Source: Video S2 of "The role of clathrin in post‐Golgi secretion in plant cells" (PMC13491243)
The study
The authors use Arabidopsis thaliana seedlings carrying an inducible artificial microRNA (XVE»amiCHCa, switched on by beta-estradiol) designed to silence both CLATHRIN HEAVY CHAIN genes, and ask how this affects endocytosis at the plasma membrane and trafficking from the trans-Golgi network/early endosome (TGN/EE).

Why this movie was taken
It is part of the tests of what the microRNA does to the endocytic machinery. The seedling expresses CLC2-GFP, a fluorescent clathrin light chain (shown in grey), and the microRNA had been induced for 45 h. A companion movie shows control conditions. Cells in the early elongation zone of an excised root tip were filmed by TIRF microscopy, which images close to the cell surface. With this marker the authors identify small dense foci as clathrin-coated pits on the plasma membrane and larger objects as TGN compartments. Single panel; 100 frames, 1 s apart (200 ms exposure); the printed clock runs from 00:01 to 01:40 (min:s). No scale bar is visible in the frames seen.

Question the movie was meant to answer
Where is CLC2-GFP found near the cell surface after induction of the microRNA, and how does its signal behave over time?

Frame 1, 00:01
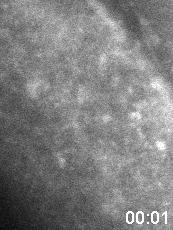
This is the outer surface of a root epidermal cell as it begins to elongate. Clathrin normally assembles here from triskelia, three heavy chains each carrying a light chain. Adaptors, including AP-2 and the TPLATE complex, gather clathrin at the plasma membrane, where the coat helps shape a pit that pinches off with its cargo. In other Arabidopsis root work, such pits form a dense field of small foci, each lasting tens of seconds. Clathrin also coats membranes at the TGN/EE, a mobile sorting station inside the cell. CLC2-GFP reports the light chain, which depends on heavy chain to join a coat, so the test is whether it still reaches these sites after 45 h of silencing.

At the start, the cell shows no clear field of pits. CLC2-GFP is mostly a diffuse haze, with a handful of larger, blurred bodies, several near the cell's edge, that fit TGN compartments by size. A few fainter, smaller spots could be residual pits, but noise makes them uncertain. The haze is probably light chain left in the cytosol for want of heavy chain, although out-of-focus fluorescence may contribute. Whether the bodies move and whether any small focus persists will help tell TGN from pits.

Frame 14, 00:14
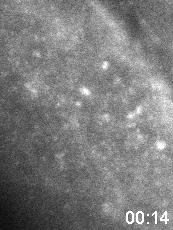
The cell still carries clathrin light chain on discrete internal bodies. Several faint patches become compact and bright where they already lay, mostly between 00:05 and 00:10, and one elongated patch resolves into two touching bodies. Because several sharpen together while a body at the cell's edge blurs, the likeliest cause is a small change in focal depth, not fresh clathrin recruitment. The first frame's blur therefore overstated how diffuse these bodies were. By size they fit TGN, so some light chain probably still sits there, perhaps with residual heavy chain.

The main bodies barely shift in 13 s, so they are not being carried quickly through the cortex over this interval. A few smaller foci also emerge; one beside the central body lasts from about 00:07 to 00:14, and could be a leftover pit or a small TGN element. Even now no dense field of pits appears and the haze remains, which fits poor coat assembly at the plasma membrane and unassembled light chain.

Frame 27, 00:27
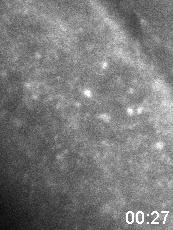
The clathrin-bearing bodies behave like long-lived compartments jostling in place. All the main ones last the whole interval, longer than a scission event would allow, and wander by no more than about their own width, which fits TGN elements confined in the cortex. They soften together toward 00:20 and sharpen at 00:21, which is probably focus. In the touching pair, one partner swings round through about 30 degrees until the two lie nearly side by side, with little change in the distance between their centres. They could be linked parts of one TGN or just neighbours, and nothing shows fission. The central body changes from elongated to rounder as it shifts slightly, perhaps by turning or remodelling.

The small focus beside it stays put and remains clearly above the noise at 00:27, about 20 s after it became distinct. That steadiness makes a residual pit plausible, though a small docked TGN element remains possible; its true age is unknown, because it was revealed as the view came into focus. Another small focus is visible near the pair. A few such foci suggest that pit assembly is severely reduced but perhaps not abolished, since no dense field forms.

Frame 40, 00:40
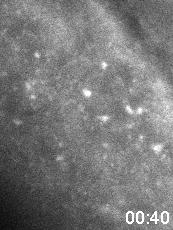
The cell still holds clathrin on the same confined bodies, but one small focus departs abruptly. The focus beside the central body is bright at 00:31 and gone by 00:32. The view softens at 00:32–00:33, yet the focus stays missing at 00:34–00:36 when its neighbours are sharp again, so defocus alone cannot explain the loss; only a weak spot shows nearby at 00:37–00:38. It was visible for about 25 s, but that is a minimum, because it first became clear as the view came into focus. A vesicle pinching off is possible; since plant vesicles keep some coat after scission (PMC13176895), it would vanish from TIRF by leaving the surface, not by instant uncoating. A small TGN element leaving would look the same. Another small focus, near the body at the lower edge of the group, stays in place from about 00:31 to 00:40, within about its own width of where one showed at 00:07–00:13.

The paired bodies keep their spacing, but a faint curved bridge joins them at 00:36 and one partner then stretches. This favours parts of one TGN, though overlapping blur could mimic a link. Foci remain sparse, consistent with reduced rather than abolished pit assembly.

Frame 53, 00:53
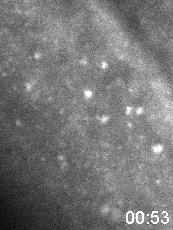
The cell's clathrin-bearing bodies remain confined, but a new one joins them: beside the uppermost body of the central group, a rounded CLC2-GFP patch emerges at 00:51 and strengthens by 00:53. It lies where none was evident at 00:40 or 00:42, when neighbours were also sharp. By size it is probably a TGN element entering the TIRF field from deeper cytoplasm, although local clathrin recruitment would look similar.

The bodies dim unevenly before this. By 00:49–00:50 the uppermost body and one partner of the close pair lose about half their contrast, while the central body and the other partner lose much less; both dimmed bodies jump back at 00:51. A small refocus probably causes the jump, with the bodies lying at different depths. The pair keeps its spacing, but a gap now separates them, weakening the earlier case for a physical link.

The small focus near the body at the lower edge weakens by 00:53 while that body stays bright. Because a focus appeared at nearly the same place early in the movie, this may be a recurring site or a small TGN element changing depth rather than one pit completing its life. A different focus below the paired bodies persists and looks more compact. Foci remain sparse, still consistent with limited residual coat assembly.

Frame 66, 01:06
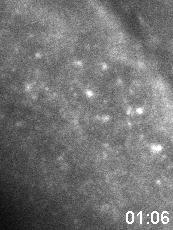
The TGN-like bodies mostly hold position, but their CLC2-GFP signals change individually. In the close pair, one partner broadens and looks lobed around 00:52–00:57, is compact by about 01:00–01:02, then dims by 01:06 while its neighbour stays bright. The view softens somewhat after 01:02, which may account for the fading of the elongated and uppermost bodies, but it cannot easily explain a difference between two touching neighbours. That partner probably remodelled and then tilted or sank out of the TIRF field, or lost some coat. The newcomer beside the uppermost central body brightens to about 00:57, persists and drifts away from it by about its own width, which favours a mobile TGN element over an anchored pit.

The small focus below the pair is weak at 01:02 and distinct in the same place by 01:04, so it persists with variable brightness. Another focus near the cell's lower edge stays put throughout, detectable in every frame. Such steadiness could be a slow residual pit or a small docked TGN element. Foci still look sparse.

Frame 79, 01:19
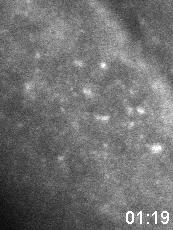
The cell's TGN-like bodies stay confined while their clathrin signals vary independently. The dimmed partner of the close pair never disappears: it becomes more compact around 01:15–01:17, then fades again. The central body puts out a short lobe around 01:11–01:14, which suggests that its membrane is remodelling or turning, and by 01:19 it has dimmed and spread. The newcomer dims with it, but its neighbour, the uppermost body nearer the cell's edge, stays sharp, so uniform defocus is not enough. The central body may be turning or sinking. The newcomer and its neighbour both persist and separate no further, suggesting local jostling rather than directed transport.

The focus below the pair weakens by 01:08, then strengthens again within about its own width, looking broader by 01:19. That favours one slightly mobile structure, perhaps a small TGN element, over one pit completing its life. The focus near the cell's lower edge holds position and only dips at 01:19. No dense pit field appears, so surface coat assembly still looks strongly reduced.

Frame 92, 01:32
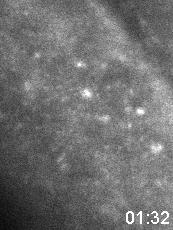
The cell's TGN-like bodies stay put while the clathrin signal at each rises or falls separately. Of the two uppermost bodies, the one nearer the cell's edge fades from about 01:26 and is only a faint patch by 01:32, while its partner and the central body are bright. The dimmed partner of the close pair also fades further, to about half its contrast of 01:00–01:02, beside a neighbour that stays bright. Broad dimming at 01:30 looks like focus, but these opposite changes do not. The fading bodies probably sank or tilted out of the TIRF field, although coat loss would look similar. The central body's recovery by 01:21 argues against lasting coat loss there.

The focus near the cell's lower edge remains detectable in place until the dimming at 01:30, so neither its dip at 01:19 nor its weakening now is evidence of scission. A long-lived focus below the elongated body briefly brightens to nearly twice its usual signal at 01:24–01:25, then returns to its earlier level before fading in the same dimming. That could be a clathrin burst, a second object passing or a step closer to the surface. Sparse, persistent foci without a dense pit field still suggest little residual coat assembly at the plasma membrane, with some light chain remaining on the TGN.

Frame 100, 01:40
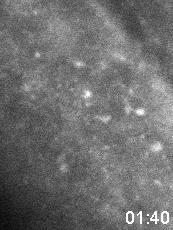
The cell ends the movie with clathrin still on the same confined TGN-like bodies, which keep changing shape and depth. The uppermost body nearer the cell's edge, nearly lost at 01:32, is compact again at 01:34–01:36 and faint by 01:40. Such quick recovery suggests that it kept its coat and that the earlier fading was tilting or sinking. The central body stretches into two lobes at 01:37–01:38, and a faint spot lies just beside it at 01:40. In other Arabidopsis root cells, clathrin-bearing parts of the TGN are released as clusters of vesicles or buds (PMC7997971), so a carrier is possible, but one frame cannot show separation. The dim partner of the close pair lengthens away from its bright neighbour, suggesting a flexible membrane, and stays dim.

The focus below the pair is still seen at 01:38 and weak by 01:40; the one below the elongated body is visible again from 01:33. In the companion control cell, dense small foci cover the surface and their pattern is replaced almost completely within 100 s. No such field forms here at any time. Light chain thus persists on the TGN while surface coats are sparse, probably because residual heavy chain is limiting.

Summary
Clathrin heavy chains, with their light chains, build coats at the plasma membrane, where pits internalise cargo, and at the TGN/EE, where cargo is sorted. In this cell, 45 h after induction of the heavy-chain microRNA, CLC2-GFP marks a few large TGN-like bodies above a diffuse haze. The bodies look blurred at 00:01 and sharpen by about 00:10, probably through focus. Most then persist to 01:40, wandering about their own width. One rounded body appears at 00:51–00:53, drifts slightly and stays. Individual bodies dim, stretch and recover independently: the uppermost body nearer the cell's edge fades by 01:32, sharpens at 01:34–01:36 and fades again by 01:40, so tilting or sinking explains it better than lasting coat loss. One partner of a close pair instead falls to about half its contrast after 01:00 and stays dim, so coat loss remains possible there. Small foci are sparse. One was visible for about 25 s and left abruptly at 00:32; others stay at fixed sites for 50 s or more with variable brightness. No dense pit field forms, unlike in the control cell, probably because too little heavy chain remains to build many surface coats.

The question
Near the surface, CLC2-GFP lies mainly on larger TGN-like bodies and in a haze, with only a few small foci that could be clathrin-coated pits. The bodies are long-lived, confined and variable in brightness; the foci are faint, and none can be confidently followed from assembly through scission. The distribution is best seen at 00:27, 00:53 and 01:25, and 01:40 shows it persisting. The control cell has a dense field of small foci that turns over almost completely in 100 s. Here, away from the bodies, the fine texture is about four times weaker relative to its background, no stronger than outside the cell, and partly static. The loss of a dense pit field is therefore clear between these two cells, but its exact size is not: there is one cell of each, brightness scales may differ, and focus varies here. The movie cannot measure remaining heavy chain. Identity rests on size and persistence, and the haze may mix cytosolic light chain with out-of-focus fluorescence.

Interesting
First, TGN-like bodies stay confined for 100 s. In the control cell bright bodies come and go more: only about half still have a bright body at the same place 40 s later, against almost all here. Losing heavy chain may reduce the traffic or mobility of clathrin-bearing compartments, or the two cells may simply differ in streaming or depth. Confinement is clear; its cause is not. Track several cells with a TGN marker and an actin marker, with and without induction.

Second, two neighbouring bodies stay close from 00:27 to 01:40, their spacing widening by only about a fifth, while each changes shape and brightness. They could be linked parts of one TGN or separately anchored neighbours; I have low confidence in a link. Super-resolution imaging, or photobleaching one partner's membrane marker, could test continuity.

Third, some small foci persist at one place longer than the roughly 42 s mean reported for productive pits in Arabidopsis roots (PMC13176895), as below the pair from about 00:40 to 01:38. This could be repeated pit assembly at a hotspot, a pit stalled for want of clathrin, or a small TGN element moving in depth. Confidence is low. Two-colour TIRF with TPLATE or AP-2 and a TGN marker would separate these.

